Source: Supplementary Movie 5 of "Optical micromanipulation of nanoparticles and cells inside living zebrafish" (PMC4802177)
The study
The authors inject latex (polystyrene) particles into the blood of zebrafish larvae about 2 days old, anaesthetised with tricaine, and use a focused 1,064 nm laser (optical tweezers) to try to handle particles and cells inside the animal. One or several traps can be active at once, and traps or the sample stage can be moved.

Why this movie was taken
It belongs to the tests of using more than one trap on injected particles in a blood vessel, near the endothelium (the cell layer lining the vessel). It is a single greyscale view that appears to be transmitted light; no fluorescent marker is shown. The frames carry no labels, clock, trap marks or scale bar. The fish line, vessel, particle size and coating, laser power and playback speed are not stated for this movie; most experiments in the paper used particles of 840 nm or 1 µm.

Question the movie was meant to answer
How do injected particles in the vessel behave when optical traps are applied to them, and what happens between the particles and the endothelium?

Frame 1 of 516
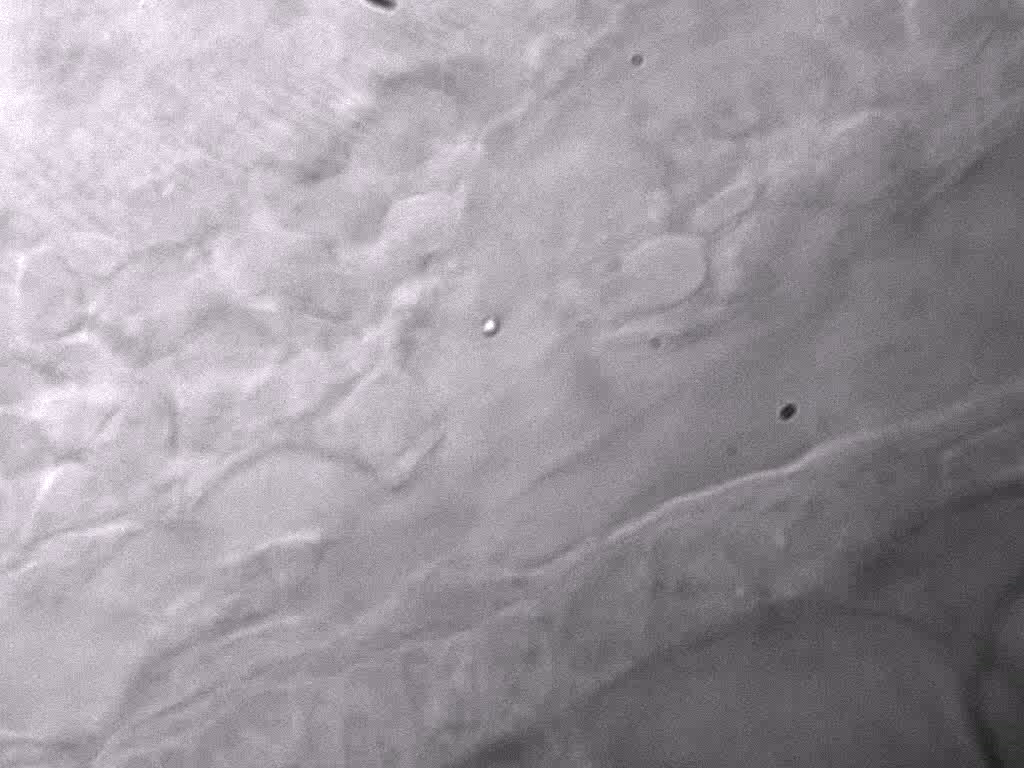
The tissue here is a blood vessel in a living zebrafish larva about two days old. Its thin endothelium encloses plasma and blood cells, and normally the heartbeat drives pulsatile flow through it, carrying nucleated red cells and anything injected. The endothelium is also an active surface: in the zebrafish caudal vein, scavenger endothelial cells and macrophages clear circulating nanoparticles [PMC9665412]. The experiment asks whether optical traps can hold or move such particles against flow, Brownian motion and adhesion to the wall.

A pale, continuous boundary running obliquely below the clear central region is probably the vessel wall, although without an endothelial marker I cannot distinguish it from neighbouring tissue layers. The rounded outlines on the opposite side are cells packed together, and the isolated oval one bordering the clear region could be a blood cell or a bulging endothelial cell. The large, smooth, dark-edged bodies beyond the wall may be yolk or notochord.

One compact, highly refractile body, probably an injected particle, lies beside the packed cells at the edge of the clear region, well away from the oblique wall. The darker body nearer the wall is dirt in the optics, because it sits at the same place in another recording from this study. A single frame cannot show flow, trapping or adhesion, so whether the particle is free, held or attached remains open.

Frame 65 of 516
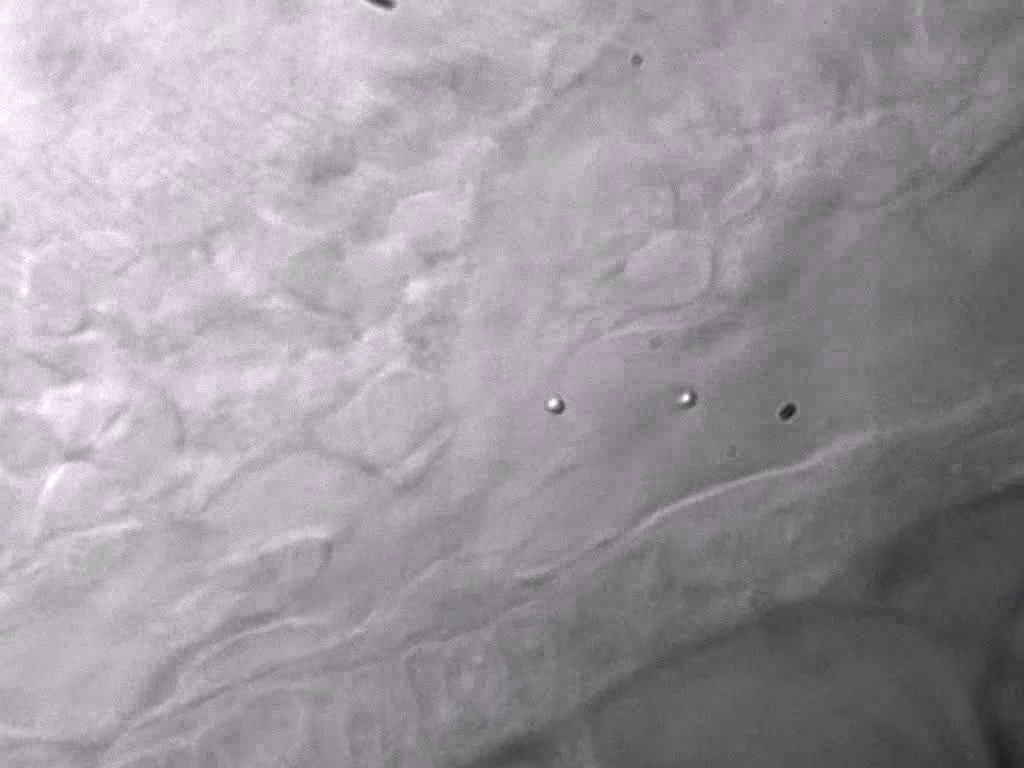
The injected particle is being steered through a vessel with flowing blood, probably by an optical trap. Soft shadows, probably out-of-focus blood cells, sweep the clear region by roughly eight to ten particle diameters per frame. They run along the oblique wall, turn at a bend beside the packed cells and leave on the far side of a still island of tissue near the oval cell. The clear region is therefore perfused lumen, and the oblique line fits its wall.

The particle starts at the margin of this flow, moves toward the wall, then reverses and travels upstream toward a second particle. It stops about two and a half diameters away and backs off. Flow would carry it the other way and Brownian motion not so far, so a steered trap is the likeliest cause. It does not look firmly bound to endothelium, and the pair shows no sticking.

The second particle appears abruptly between frames 24 and 25, then stays within a fraction of its diameter while blood cells keep passing. Blood probably carried it in and another trap caught it; coming into focus while attached to a surface is the alternative. It sharpens late, as the tissue outlines also change, so the focal plane has probably shifted; this is not evidence of uptake.

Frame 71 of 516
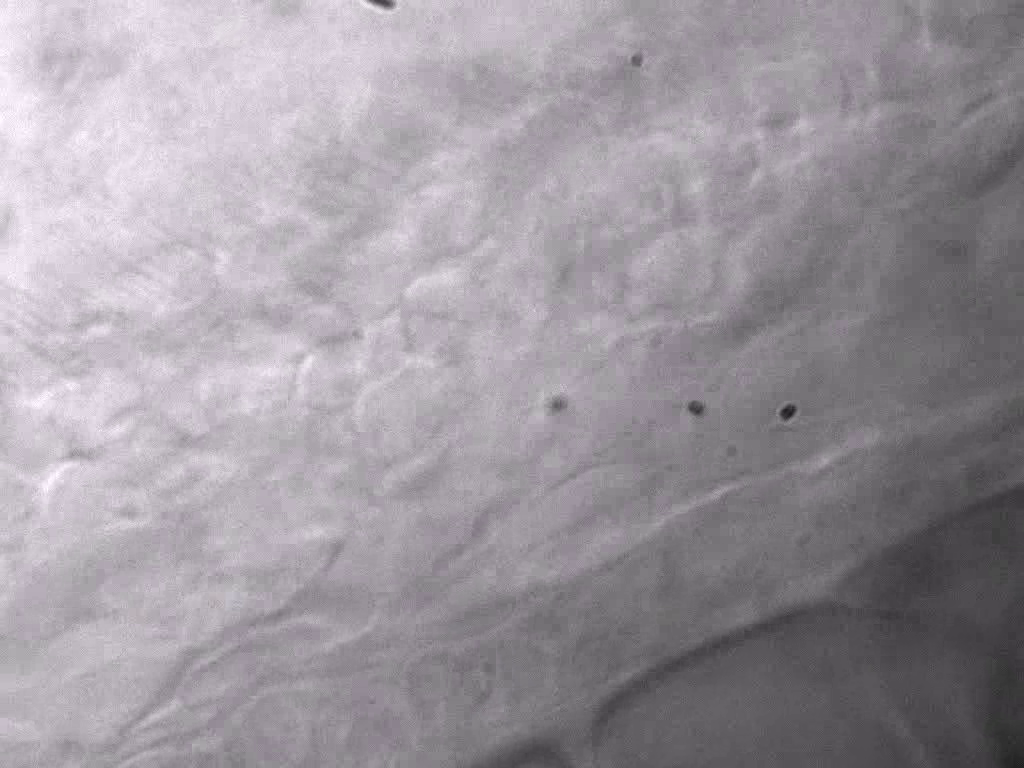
The two injected particles stay suspended or held within the vessel region while the focal plane moves through the tissue. The wall outline and the cell bordering the lumen soften as the edge of the large body beyond the wall sharpens, and both particles turn from bright-centred to dark. The particle nearer the packed cells changes first and ends fainter, so the two probably sit at different depths or one is moving axially. This is neither lysis nor uptake.

A particle firmly held in a trap formed by the imaging objective would normally follow the focus and keep its appearance. These do not, so their traps may be focused independently of the image, or weak in depth, or the particles may be anchored at their own depth. Shadows of probable blood cells still come and go, so particles simply left free would be expected to wash away.

The particle nearer the fixed dirt also shifts by about two-thirds of its diameter toward the wall, while its neighbour barely moves sideways. That argues against shared flow and, for the shifted particle, against rigid adhesion. Neither particle reaches the endothelium.

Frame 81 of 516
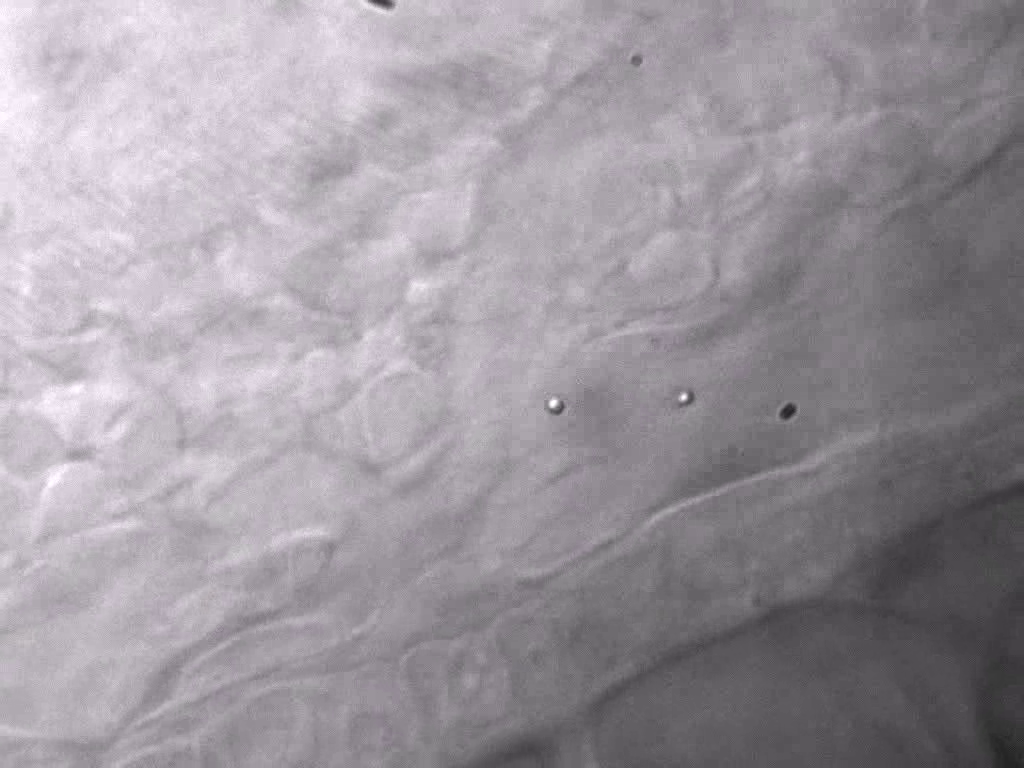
The two injected particles remain in place in the plasma as the focal plane reverses and returns to them. Both fade further, then darken and regain bright centres, while the vessel wall and packed cells sharpen again. The particle nearer the packed cells blurred first and now recovers last. That fits two particles at stable, slightly different depths better than axial movement, so it supports the first of my two earlier explanations.

The other particle drifts back from the wall by about two-thirds of its diameter as focus returns. Because this shift largely follows the focus, it may be partly optical, so my earlier argument against rigid adhesion from that shift is weaker.

Neither particle is swept along the vessel, although blood was seen to flow through this lumen earlier and a soft shadow, probably an out-of-focus blood cell, still crosses between them in the last frame. Something therefore probably holds them, unless the plasma at their depth is much slower; the refocus alone cannot distinguish traps from anchoring. They stay apart and clear of the endothelium, with no sign of binding or uptake.

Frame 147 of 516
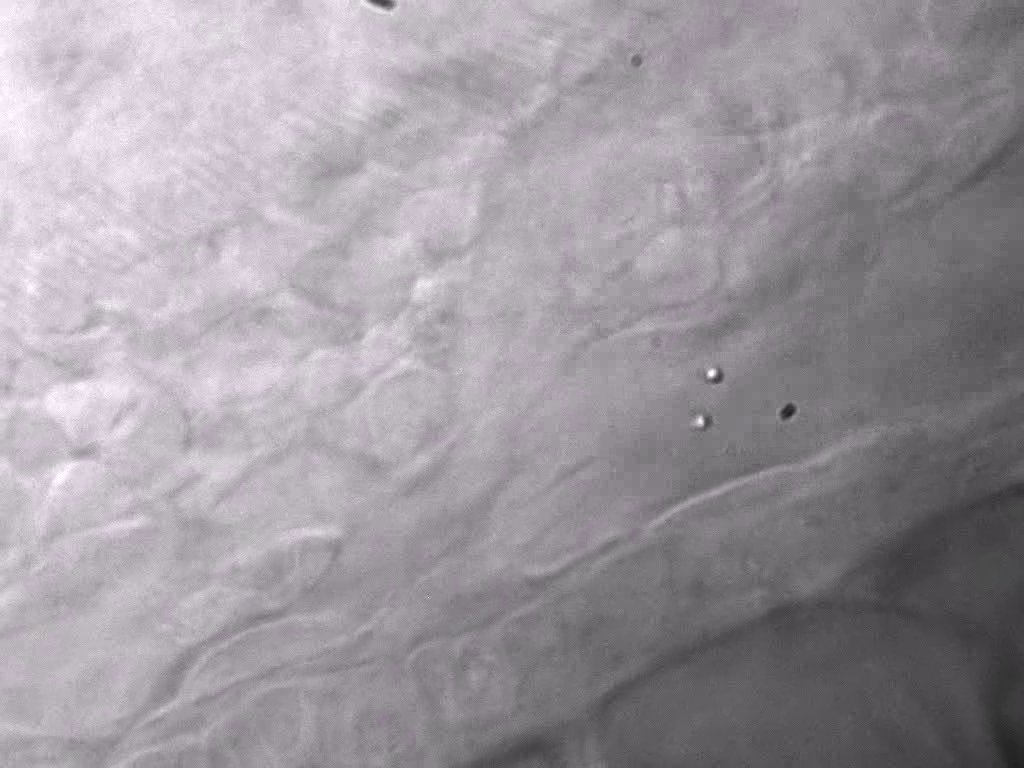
The two injected particles now move one at a time, which is best explained by separately steered optical traps, or one trap switched between them. The particle nearer the fixed dirt goes first, shifting about two and a half diameters toward the vessel wall, sliding along the vessel and back, and then withdrawing partly from the wall, while its neighbour stays still. Then the neighbour crosses the plasma by about eight diameters and ends beside it, on the side away from the wall, while the first stays nearly in place. Tissue drifts by only a fraction of a diameter, so this is neither stage movement nor shared flow.

The long-stationary particle is therefore not rigidly anchored, as I had allowed; a trap or slow plasma held it. The pair passes without visible sticking, and neither particle reaches the presumed endothelium, so adhesion there remains untested.

Soft shadows, probably out-of-focus blood cells, keep streaming along this stretch toward the bend by about eight to ten diameters per frame. The neighbour travels the opposite way, upstream, which flow cannot explain. The cells may run at another depth, so the speed in the particles' own plane is unknown.

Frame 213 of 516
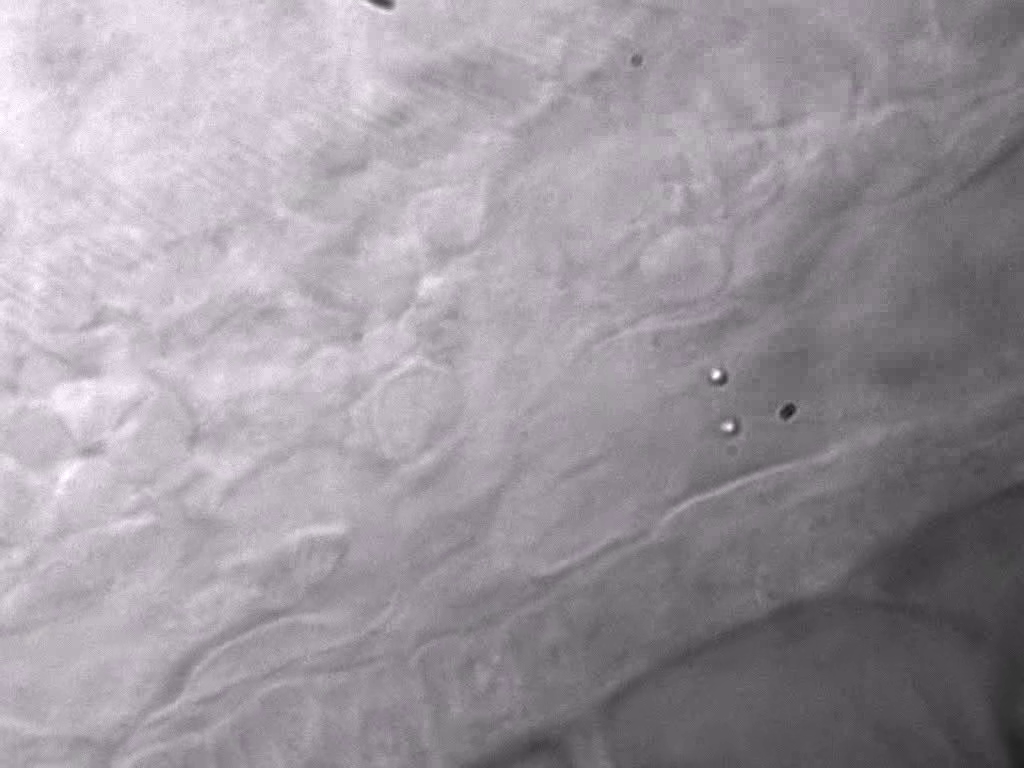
The two injected particles now stay put while blood cells probably pass them, so traps may be holding them against flow. Soft dark shadows come and go in the plasma, on both sides of the pair; one is stretched along the vessel, and another lies right beside the wall-side particle. Taken together, they shift along the vessel toward the bend beside the packed cells, by roughly eight to ten particle diameters per frame, which fits out-of-focus blood cells in perfused lumen. If they run at another depth, the particles may feel less drag.

Early on, the wall-side particle shifts about one and a half diameters along the vessel and then stops, while its neighbour barely moves. The shift is upstream, against the blood, so a small trap adjustment explains it better than flow. Afterwards both stay within about a tenth of a diameter while the surrounding tissue drifts slowly by about a quarter of one, which also favours holding from outside the tissue.

The pair then stays about two and a half diameters apart, without sticking together. The nearer particle remains roughly two and a half diameters from the presumed endothelium, so there is still no contact to test.

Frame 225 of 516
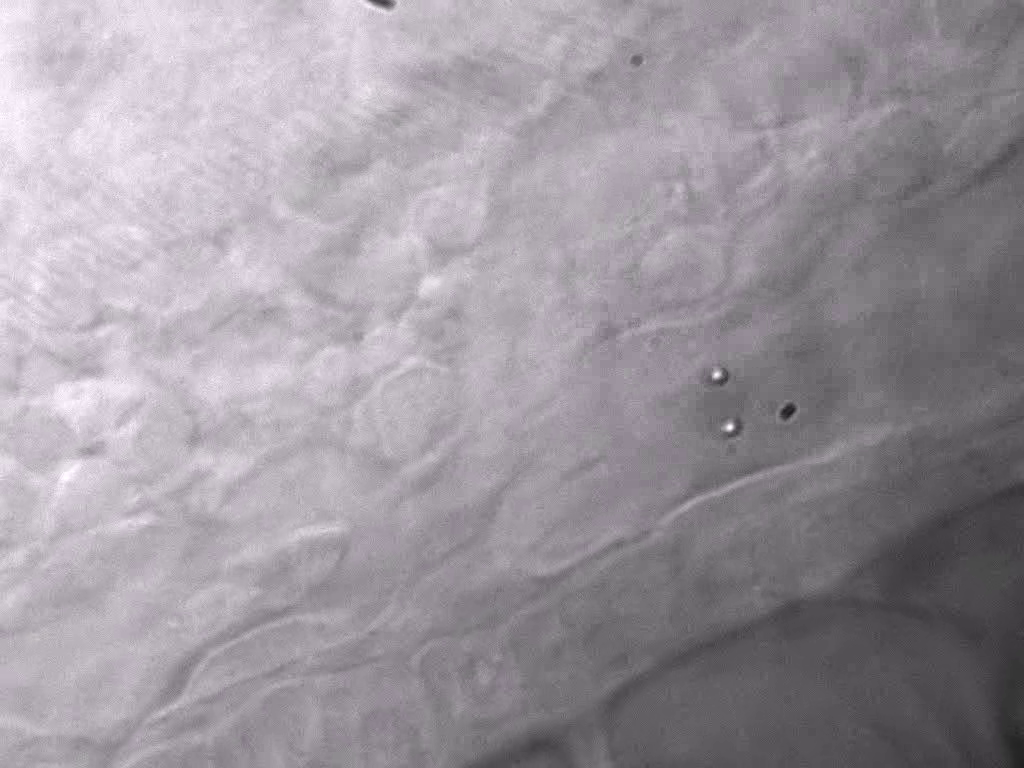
The two injected particles stay confined while blood cells probably keep passing them. Soft shadows still come and go in the plasma, and by the end one darkens the area around the pair, yet neither particle moves by more than a small fraction of its diameter. Both keep their bright centres, so they have not been pushed noticeably in depth either.

A red cell is several times wider than a particle of the size usually used in this study, so one crossing the same plane would probably knock or drag it. The lack of any jolt therefore favours cells passing above or below the particles, though firm traps could also resist a weaker push. Free particles would be expected to wander or drift, so some hold on each remains likely, but this interval does not separate trapping from local adhesion or still plasma.

The particles keep their spacing from each other and from the presumed endothelium, so wall binding is still untested.

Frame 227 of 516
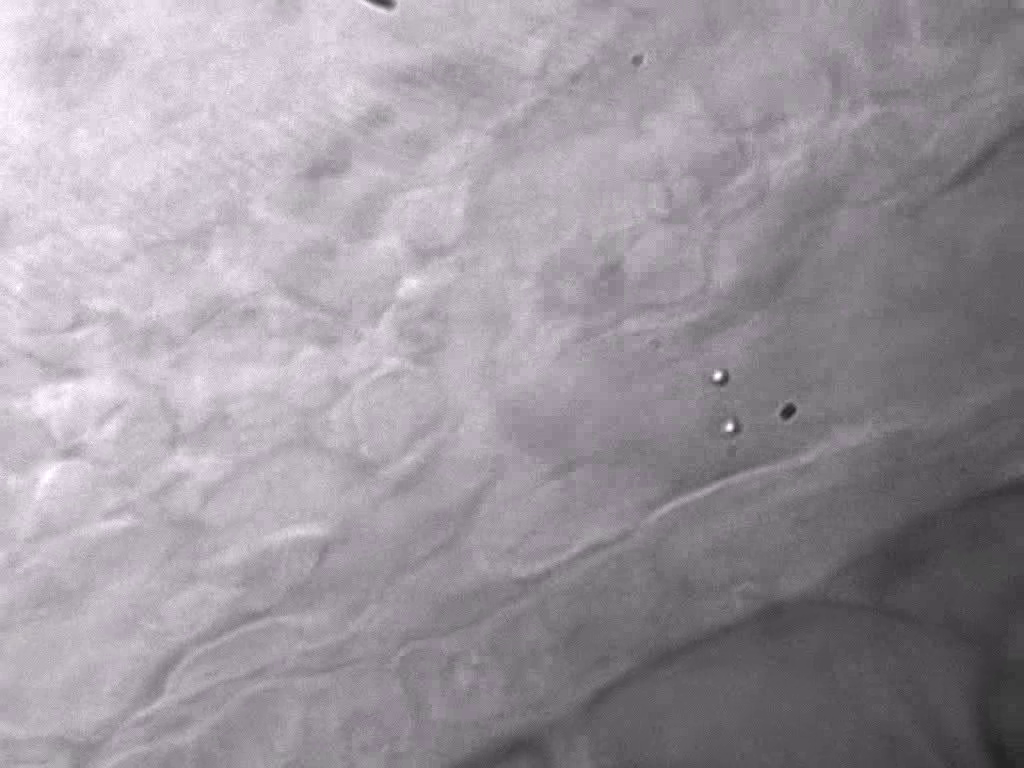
The two injected particles are now very probably held by traps, because the vessel moves around them and they do not go with it. The wall, the packed cells and the large body beyond the wall all shift together by a little over one particle diameter, mostly in the first step. Both particles keep their positions relative to the fixed dirt, and so to the optics, to within a small fraction of a diameter. A moved stage would do this, as would a small movement of the fish. Particles stuck to the tissue, or free in still plasma, should have been carried along with it. This weakens the adhesion and still-plasma explanations I had left open and favours two simultaneous holds.

Soft shadows, probably blood cells, continue to come and go at another depth without jolting either particle. The oblique wall comes slightly nearer, but endothelial contact has still not occurred.

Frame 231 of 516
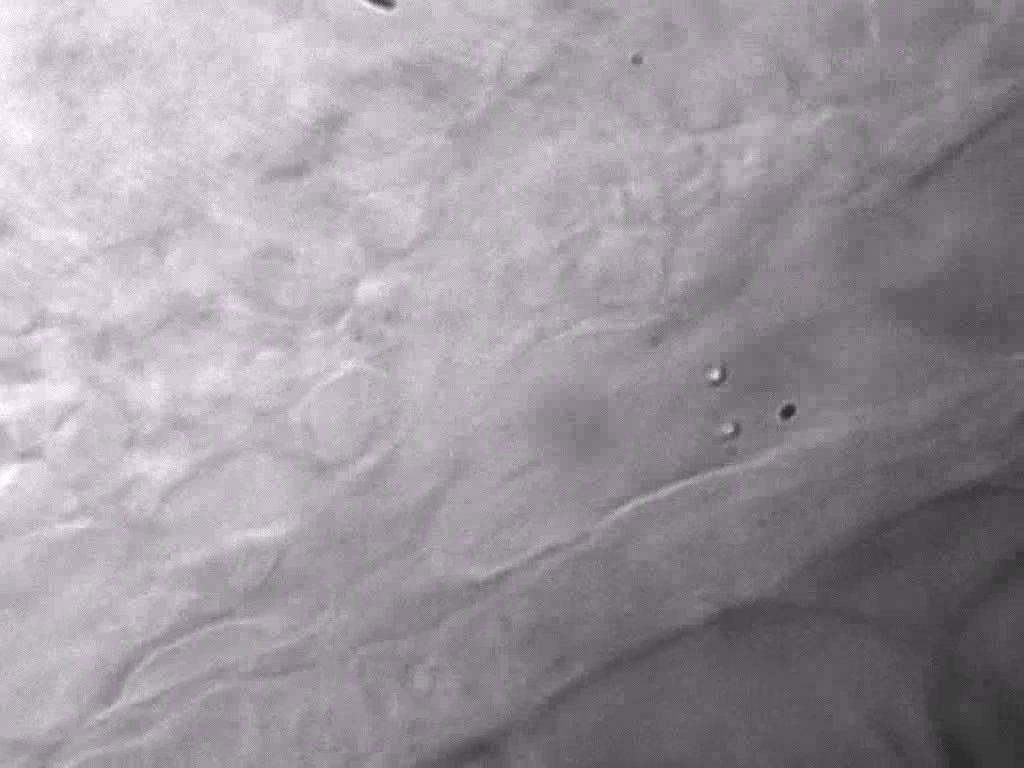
The traps keep holding both injected particles as the vessel makes a second, larger move around them, which strengthens the two-trap reading. The wall, the packed cells and the large body beyond shift together by about two particle diameters along much the same line as before, nearly all in one step. The particles stay within about a third of a diameter of their places relative to the fixed dirt. A stage step is likelier than blood flow, which would not carry solid tissue.

The hold is not perfectly rigid. With that step the wall-side particle loses its bright centre and edges toward the wall, and its neighbour then dims more mildly. The first has probably been displaced in depth, by drag from the moving plasma or by different tissue bending its trap beam. Some packed-cell outlines also change, so a small depth change of the fish could contribute.

The oblique wall now lies about two diameters from the nearer particle, still without contact. Soft shadows, probably blood cells, persist on both sides.

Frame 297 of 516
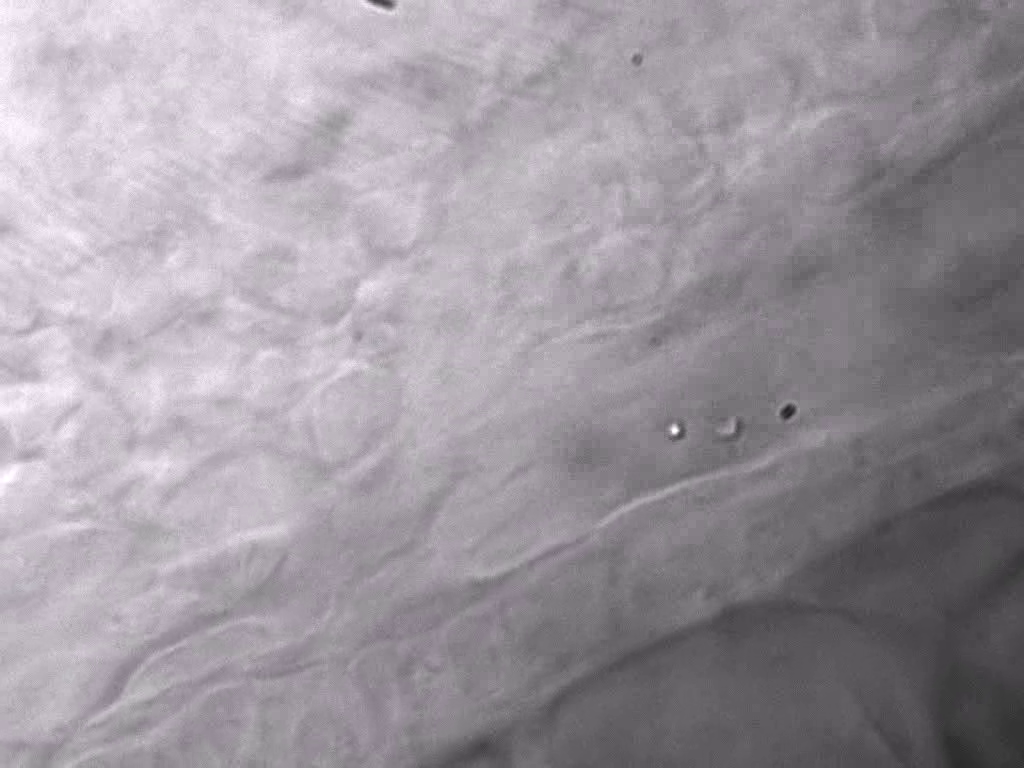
The traps now reposition one injected particle around its neighbour. The particle farther from the wall crosses the plasma by about four diameters, passing its neighbour and coming within roughly one and a half diameters of the presumed endothelium. It pauses there, then backs off by about one diameter and stays put. The neighbour and tissue hardly move, so neither flow nor a stage step explains this; one steered trap does. The pair ends about as far apart as before, now nearly along the vessel, with no visible sticking.

The travelling particle dims near the wall and regains a bright centre after withdrawing, so its depth probably changed. A weaker trap or distortion by nearby tissue could do this. Its free retreat argues against firm adhesion, although contact was not visible.

The neighbour keeps its dim, crescent-like appearance long after the tissue stopped moving. Drag would have relaxed, so my earlier drag explanation is less likely than a distorted trap or altered resting depth; contact with a surface above or below remains possible.

